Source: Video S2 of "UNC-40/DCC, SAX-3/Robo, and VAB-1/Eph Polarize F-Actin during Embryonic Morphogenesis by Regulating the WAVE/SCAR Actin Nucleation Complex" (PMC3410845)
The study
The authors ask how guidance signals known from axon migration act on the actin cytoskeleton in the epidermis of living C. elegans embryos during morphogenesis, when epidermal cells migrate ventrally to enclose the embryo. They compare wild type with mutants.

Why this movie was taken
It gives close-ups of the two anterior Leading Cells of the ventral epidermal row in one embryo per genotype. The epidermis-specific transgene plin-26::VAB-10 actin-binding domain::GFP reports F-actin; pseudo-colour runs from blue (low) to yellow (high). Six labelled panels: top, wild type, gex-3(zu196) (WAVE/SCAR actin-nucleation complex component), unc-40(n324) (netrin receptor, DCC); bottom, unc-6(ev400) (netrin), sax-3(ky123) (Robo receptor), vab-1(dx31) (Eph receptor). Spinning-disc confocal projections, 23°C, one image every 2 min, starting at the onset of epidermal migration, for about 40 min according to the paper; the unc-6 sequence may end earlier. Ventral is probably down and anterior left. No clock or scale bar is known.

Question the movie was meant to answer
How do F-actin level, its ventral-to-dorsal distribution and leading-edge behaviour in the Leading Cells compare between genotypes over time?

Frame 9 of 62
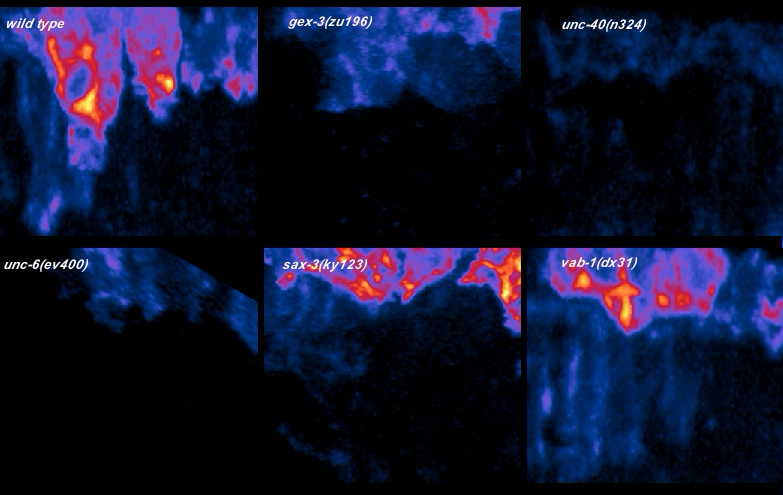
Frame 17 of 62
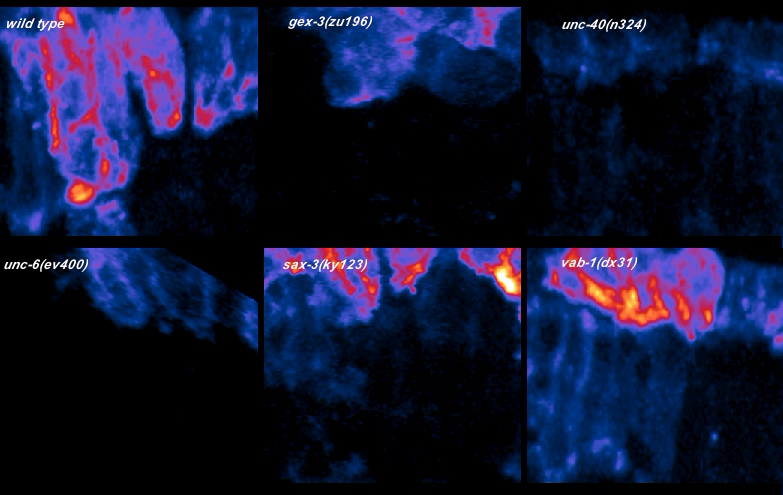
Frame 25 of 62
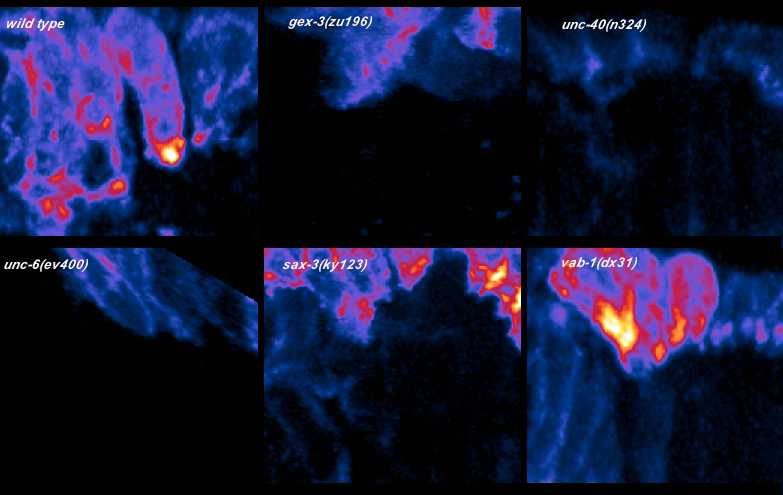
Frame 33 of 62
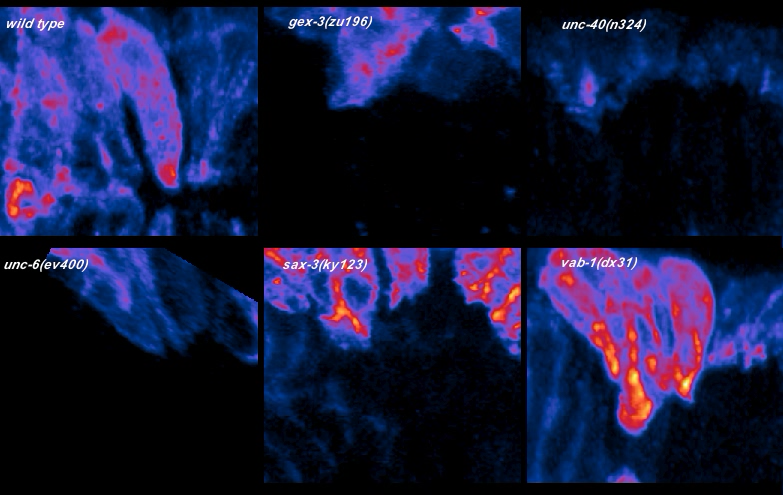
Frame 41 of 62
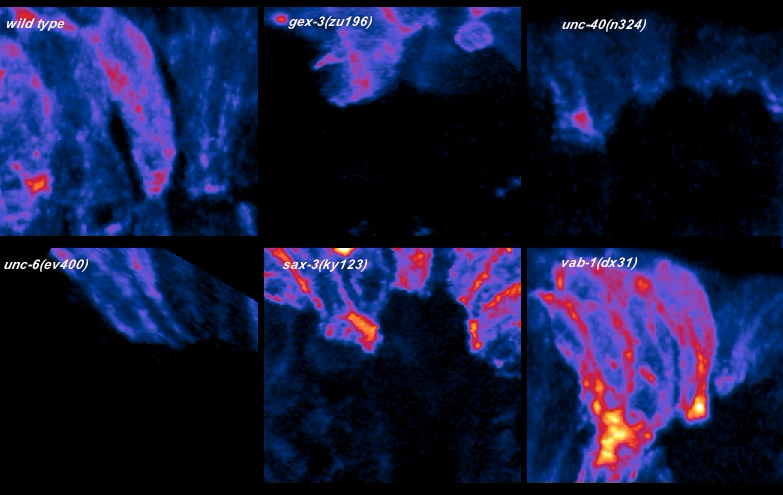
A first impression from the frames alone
Ring, crescent and flare sequences in wild type could be phagocytic cups around dying neuroblasts rather than migration or junction actin. Seen: three compact, very bright F-actin events occur one after another at separate sites. The posterior tip forms a crescent on the rim of a rounded profile (frame 23). A small loop in the anterior cell (frame 25) becomes a saturated spot (frame 28) and splits into fragments (frame 30). An arc at the anterior midline (frame 33) becomes a saturated spot (frame 35) and is nearly gone by frame 37. Each is brief, rounded and followed by loss of signal, with little forward movement tied to it. Established knowledge: the first programmed deaths on the ventral side happen around the time of ventral enclosure, ventral epidermal cells engulf corpses, and engulfment uses a Rac-dependent actin cup. Inference: the notes read these as assembly, contraction or junction remodelling, but cup closure followed by phagosome actin loss would also give crescent, ring, then disappearance within minutes. No corpse is visible here.

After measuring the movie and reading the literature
Migrating skin cells may swallow dying neighbours
Brief bright actin rings and spots in the skin cells that lead closure of the worm embryo's belly appear at two matching places in three embryos, and may be those cells swallowing dying neighbours, an event already described at this place and time, although no dying cell is marked in these movies.

No movie here marks a dying cell or a phagosome, and no ced mutant was filmed. Engulfment is therefore an inference.

During ventral enclosure the anterior epidermal Leading Cells crawl over neuroblasts. The first reader noted three short F-actin flares in wild type and proposed phagocytic cups. All 3 of 3 flares are real. Images are stored twice, giving 31 time points two minutes apart. The posterior tip forms a crescent on a rounded profile and fades over about eight minutes; a loop in the anterior cell becomes a saturated spot, two pieces, then nothing; a C-shaped midline arc becomes a spot for one time point. Video S1 shows the last one truly vanishes. The reader's "little forward movement" does not hold for the tip, which keeps advancing.

Flares or rings recur at two sites, posterior tip and posterior margin of the anterior cell, in 3 of 3 embryos examined closely with bright Leading Cells: two wild type and one vab-1. This was judged by eye. The most cup-like sequence, a cap on the cell side of a round lobe, then a complete ring, then a spot, was seen in 1 of 3 (Video S3 wild type). A loop-to-spot sequence was followed in three anterior cells, including the contralateral wild-type one.

Published work offers an explanation. Cells C1 to C3 die on the ventral surface shortly after enclosure begins and are engulfed by ABplaapppa, ABpraapppa and ABplaapppp, with GFP::moesin showing actin under the pseudopods (also 25, 32). If the view is not flipped, this predicts one meal in each upper Leading Cell and one in the lower anterior cell. The cell names are inferred from position.

Several results count against it. Lobe and ring centres are at or above cell-body brightness in 3 of 3 measurements. The Video S3 tip event starts from a pointed protrusion and ends in spikes, so a bleb or folding protrusion remains possible. Wild type shows three upper flares where two are predicted. The midline flare may well be contact actin. The Video S3 sax-3 panel showed no clean ring, and the dim gex-3, unc-40 and unc-6 panels are not valid controls.

The source paper does not mention engulfment, yet Fig 3 wild type shows the ring and remnant, unmarked, beside arrowed protrusions. If these are cups, the biology is known from PMC6107108; what is left is a caution that cups might enter Leading Cell actin measurements, which was not tested. The same reporter with a corpse marker, or in ced-3 embryos, would decide it.

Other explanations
1. Bleb or rounded lobe at the migrating tip whose actin cortex re-forms and retracts, or a protrusion that folds back (about 0.2 for the tip flare). For: reporter-positive lobe, pointed protrusion before and spikes after, tip advance. Against: loops also occur at the anterior cell's margin, away from the free tip.
2. Junction or contact actin at the midline (about 0.5 for the midline flare, its leading rival). For: it lies in the contact zone where linear bright actin persists. Against: C shape then spot, gone in 2 min.
3. Macropinocytosis or actin-coated vesicle (about 0.1). For: closed rings that vanish. Against: matching sites by eye in 3 of 3 embryos.
4. Imaging artefact (under 0.01). Duplication and clipping are real, but shapes change over successive acquisitions and recur in another embryo.

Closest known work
Nearest: PMC6107108 (opened). Same: C. elegans embryo, start of ventral enclosure, ventral epidermal cells, actin-labelled pseudopods closing into a ring around C1-C3. Differs: corpses and phagosomes are marked, reporter is ced-1-driven GFP::moesin, migration and guidance mutants not studied. Left as new: only the suggestion that unmarked cups appear in enclosure F-actin movies, and in one vab-1 embryo.
PMC8769646 (opened): C1-C3 die at about 330 min, each engulfed by a particular ventral hypodermal cell.
PMC3260314 (opened): the three phagosomes form in three adjacent hypodermal cells at about 330 min; phosphoinositide markers.
PMC7151205 (opened): review; LC actin described as lamellipodia, no engulfment in passages found.
PMC3410845 (source, opened): ring pictured, not discussed.

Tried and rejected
The standard ImageJ Fire table left residual 46 and was dropped; an empirical colour path gave 6.8. Counting hot blobs does not discriminate: WT 5 detections, of which 2 (t3-t4) are not cup-like; vab-1 26, mostly irregular; sax-3 15, mostly a bright cell at the panel edge. Identification therefore rests on shape judged by eye, with no blinding and no null model for site recurrence. Lumen darkness as a corpse sign came out against or neutral in 3 of 3 S3 measurements. Absence in gex-3, unc-40 and unc-6 is no control because signal is low. WT tip values at t9 and t28 are segmentation errors. Movie time could not be aligned exactly to the published 330 min; the source gives Leading Cells meeting at 320 min in text but about 40 min after 250 min in Fig 2B.

